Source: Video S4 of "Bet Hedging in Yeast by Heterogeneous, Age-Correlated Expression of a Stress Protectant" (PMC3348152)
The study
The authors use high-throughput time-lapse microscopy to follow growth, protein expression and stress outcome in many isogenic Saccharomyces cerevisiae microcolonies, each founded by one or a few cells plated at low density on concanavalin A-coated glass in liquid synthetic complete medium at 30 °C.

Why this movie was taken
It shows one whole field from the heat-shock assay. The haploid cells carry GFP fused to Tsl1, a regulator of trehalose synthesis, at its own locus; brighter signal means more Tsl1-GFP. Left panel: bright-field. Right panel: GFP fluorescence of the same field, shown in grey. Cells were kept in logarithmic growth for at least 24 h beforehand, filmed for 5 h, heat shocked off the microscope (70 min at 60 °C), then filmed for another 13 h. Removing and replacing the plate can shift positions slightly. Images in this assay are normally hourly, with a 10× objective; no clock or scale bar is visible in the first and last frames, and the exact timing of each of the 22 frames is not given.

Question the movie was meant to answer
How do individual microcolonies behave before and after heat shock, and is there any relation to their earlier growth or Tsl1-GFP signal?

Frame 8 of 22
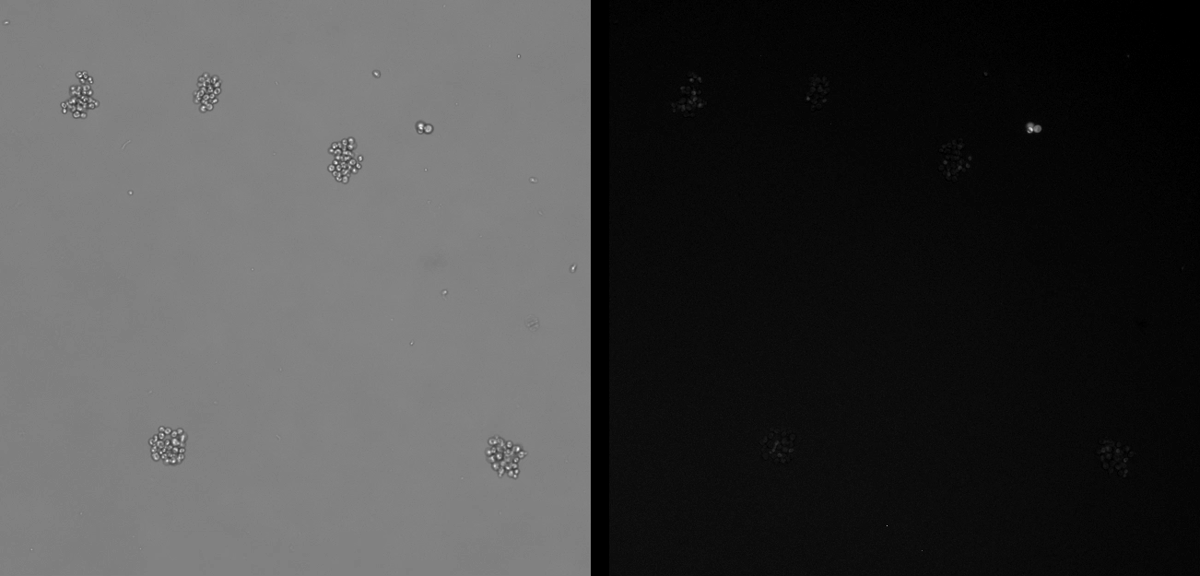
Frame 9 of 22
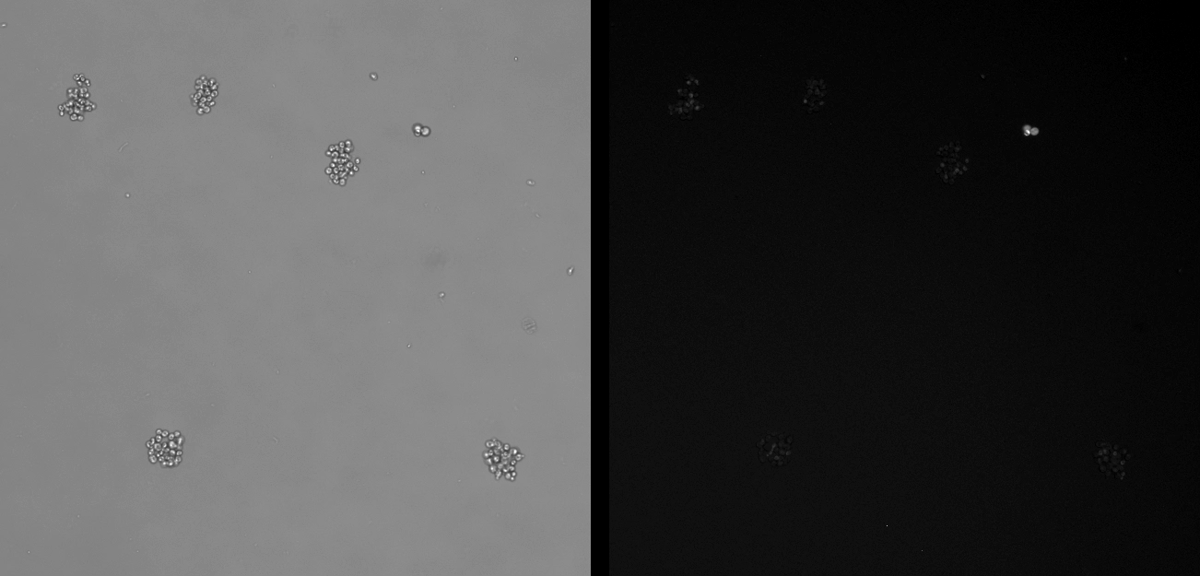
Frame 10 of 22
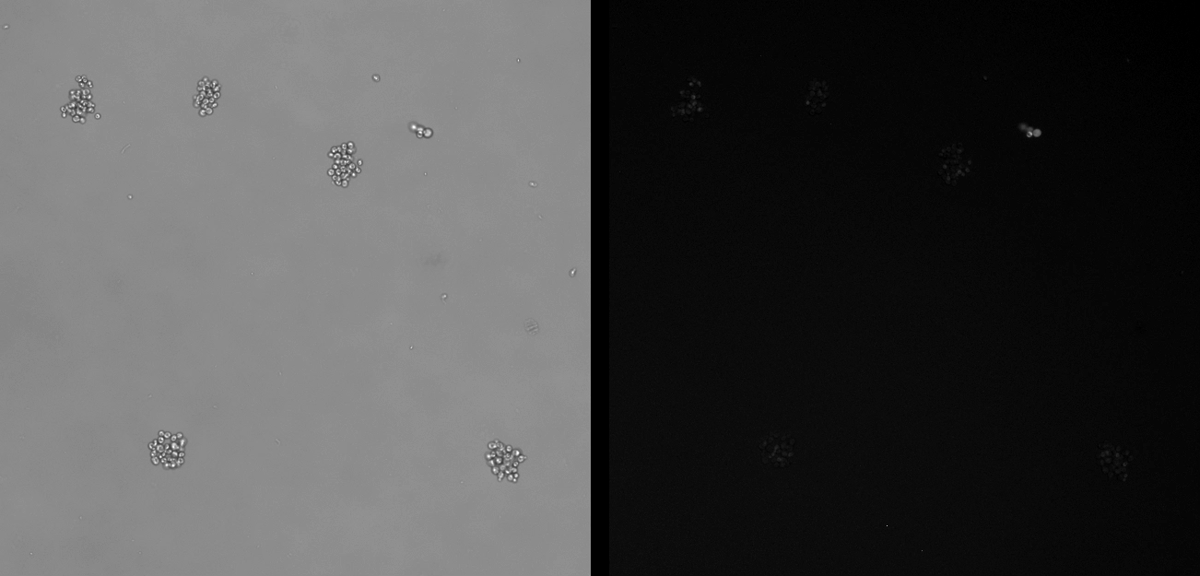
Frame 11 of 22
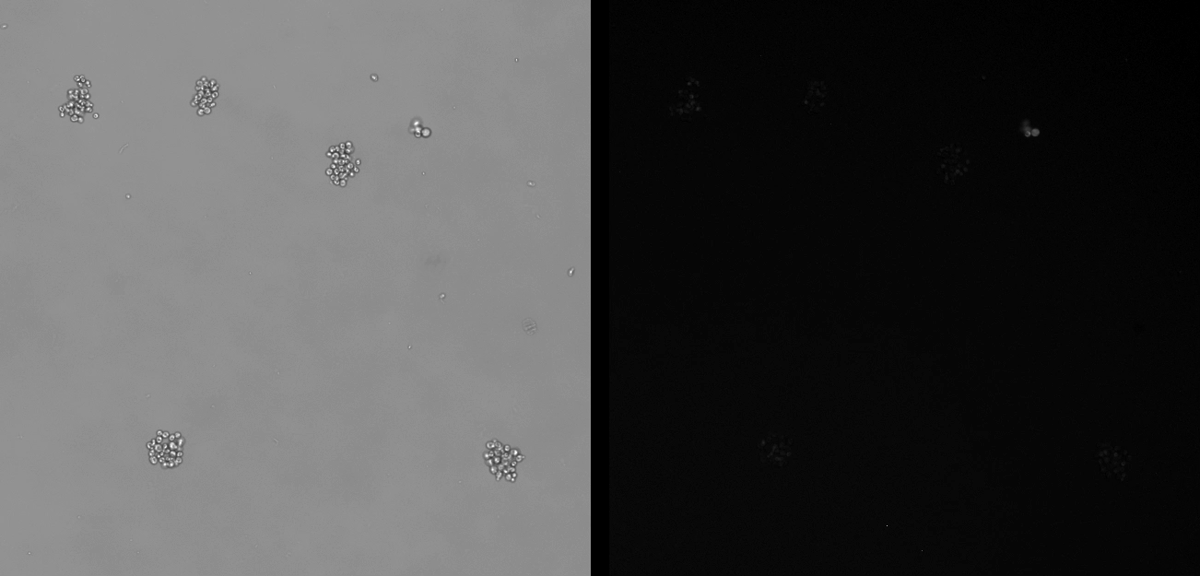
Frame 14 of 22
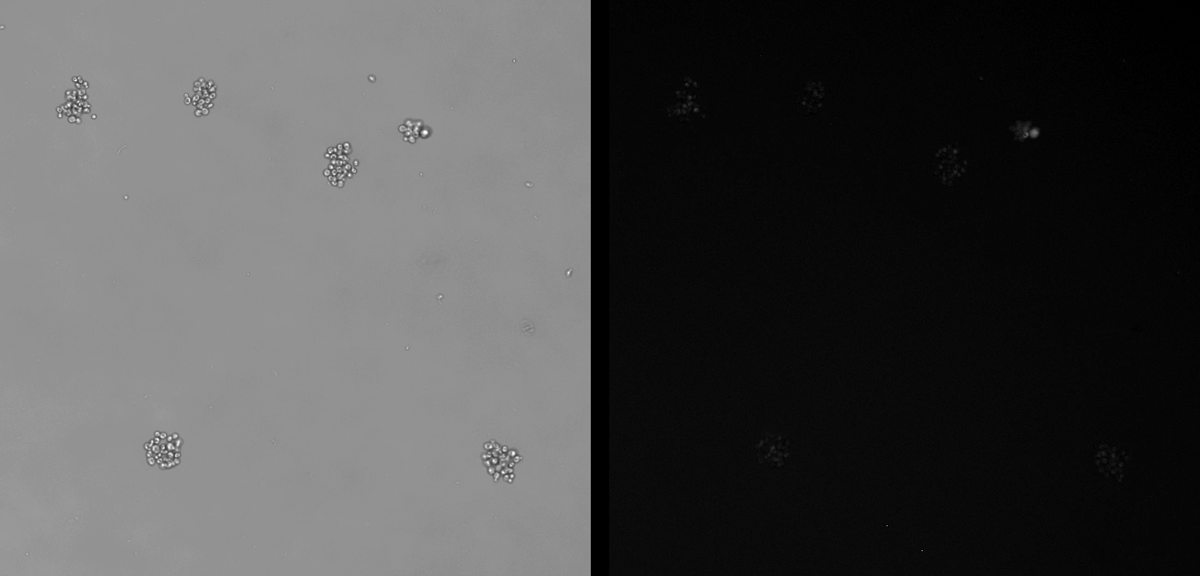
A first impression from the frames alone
Within the surviving lineage, the proliferating cell is apparently the dimmer third member, not the two brightest cells. Frames: after the shock, new bodies accumulate beside the dimmer third body. The round bright cell shows no clear bud through frame 14, and the crescent-marked cell never visibly buds. From frame 15, bodies flank the round cell, so some budding from it cannot be excluded. Knowledge: asymmetric division can give a yeast daughter a different age and damage load from its mother. Inference: the dimmer body was probably a bud formed slowly before the shock. It may have received enough protectant without the mother's damage, so very high Tsl1 could mark a failing mother while her daughter survives. The lineage-level link between Tsl1 and survival could then hide a different relation at the single-cell level.

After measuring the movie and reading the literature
Dimmer sibling regrew first; not a general rule
In the one yeast group that regrew after heat shock here, the dimmest of three cells carrying a protective marker multiplied first, but one of the two brighter cells probably revived hours later, and in the only other heat-shock movie the brightest two cells were the ones that regrew.

No viability, age or damage marker was imaged and cells cannot be followed between frames at this magnification, so the cause proposed by the first reader is untested. What can be tested is who multiplies first, in one group of three bodies.

Before the shock this slow, bright group held two bodies, and a third, dimmer one grew beside them from about frame 2. It was the dimmest in all five frames in which it was fitted, yet brighter than most cells elsewhere in the field. After the shock it was only about 15% dimmer than the round cell. New bodies collect on its side from frame 10, while the round cell shows no bud through frame 14 and the crescent-marked cell never visibly buds. The description of frames 8-14 is therefore right, and the third body was a bud or daughter formed slowly before the shock.

The claim that the two brightest cells fail is weaker. At frame 16 bodies lie on the round cell's free side at 26 and 34 grey levels, where its own halo would give about 1. In frames 17-19 the brightest of these exceeds every one of 22, 36 and 41 other progeny peaks. This suggests that they inherited the round cell's protein as late buds. Against this, frame 15 gave no such peak and most flanking peaks are ordinary, so progeny pushed round a dead cell keep about a one-in-four chance. The crescent cell fades relative to the round one and may be dead; it is the only body that fits a failed bright parent.

Video S5, the only other heat-shock movie, goes the other way. Two of about nine bodies regrow, and they are the brightest two after the shock and, by layout, before it. The pre-shock match is not secured by registration, and dying cells may lose fluorescence. In one unshocked colony of Video S3, a few bright cells persist beside dim fast-growing ones, so dim prolific progeny beside a bright cell does not require heat damage.

The paper describes a highly fluorescent cell surviving, dividing slowly once or twice, then giving fast progeny, without saying which body divided. Fig 3A shows the extra dim body at 2 h. Colony scoring in Fig 3B, 3C and S10 could hide sibling differences, but sorted single cells in Fig 4B survive better with more Tsl1-GFP, about 7, 20 and 27%.

What is left is a refinement of the authors' example, in 1 of 2 regrowing groups: the newest, least bright member divided first. An inverse link between Tsl1 and survival is not supported, and a link with recovery lag is undecided, with S5 leaning against it.

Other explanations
1. The brightest cells are failing mothers and the less damaged daughter is the survivor (first reader). As a general rule: about 8%. For L and T in this group alone: about 25%. For: T was the newest body (seen); L, the brightest in frames 2-9, never visibly budded and faded relative to R. Against: R, brighter than T, probably revived; S5 (1 of 1) and sorting in Fig 4B go the other way; L has the smallest fitted radius (about 2.2 px against 3.4 for R), not the look of a large old mother. Untested: age, damage, viability.

2. R is dead too and the flanking bodies are T's progeny pushed round it: about 25%. For: cells cannot be tracked between frames, the cluster grows toward R, frame 15 gave no flank peak, and most flank peaks are of ordinary brightness. Against: the brightest flank peak exceeded all 22, 36 and 41 other progeny peaks in frames 17-19, and the halo control is about 1 grey level.

3. Identity swap across the shock: about 5%. Against: L-R-T geometry and brightness order match in frames 6 and 8.

4. T is dim only through defocus or overlap: about 10%. For: its offspring are blurred at 10-12 and T is only about 15% dimmer than R after the shock. Against: T is dimmest in 5 of 5 pre-shock frames.

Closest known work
Nearest: PMC3348152 (opened: passages and figures), same movie. Same: bright slow cell survives, slow first divisions, then dim fast progeny. Left as new: in this one group the first divider was the dimmest, newest of three bright bodies and a brighter one probably followed later.

PMC6241136 (opened: passages): repeats that slower and higher-Tsl1 microcolonies survive heat better; daughters tend to inherit the mother's growth rate with occasional switches. Differs: no sibling-level survival in the passages read.

PMC3927587 (opened: passages): model of age-correlated heat resistance in which mothers preferentially retain damage. Differs: simulation, no such lineage.

PMC7876269 (opened: passages): found no influence of initial TSL1 level on growth rate. Differs: no sibling heat survival in the passages read.

PMC4175738 and PMC10538663 (abstract openings only): mother-daughter asymmetry and retention of dysfunctional mitochondria; background only.

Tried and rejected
Absolute GFP over time (display gain varies). Dead-colony sums as normaliser (erratic, spoiled by background). Automatic tracking of R (followed L in frames 8-9, lost R from 20); hand-checked positions used to frame 19. My first reading of the frame-16 peaks of 38-39 as R's flanks was wrong (they lie left of R); replaced by the sector, halo and peak test of a check. S5 registration across the shock on two other colonies gave disagreeing shifts, so pre-shock identity there is by layout only. Videos S1 and S2 not opened (bright-field growth, no heat shock by description). Five searches found no direct test of mother versus daughter heat survival by Tsl1; absence is not established.

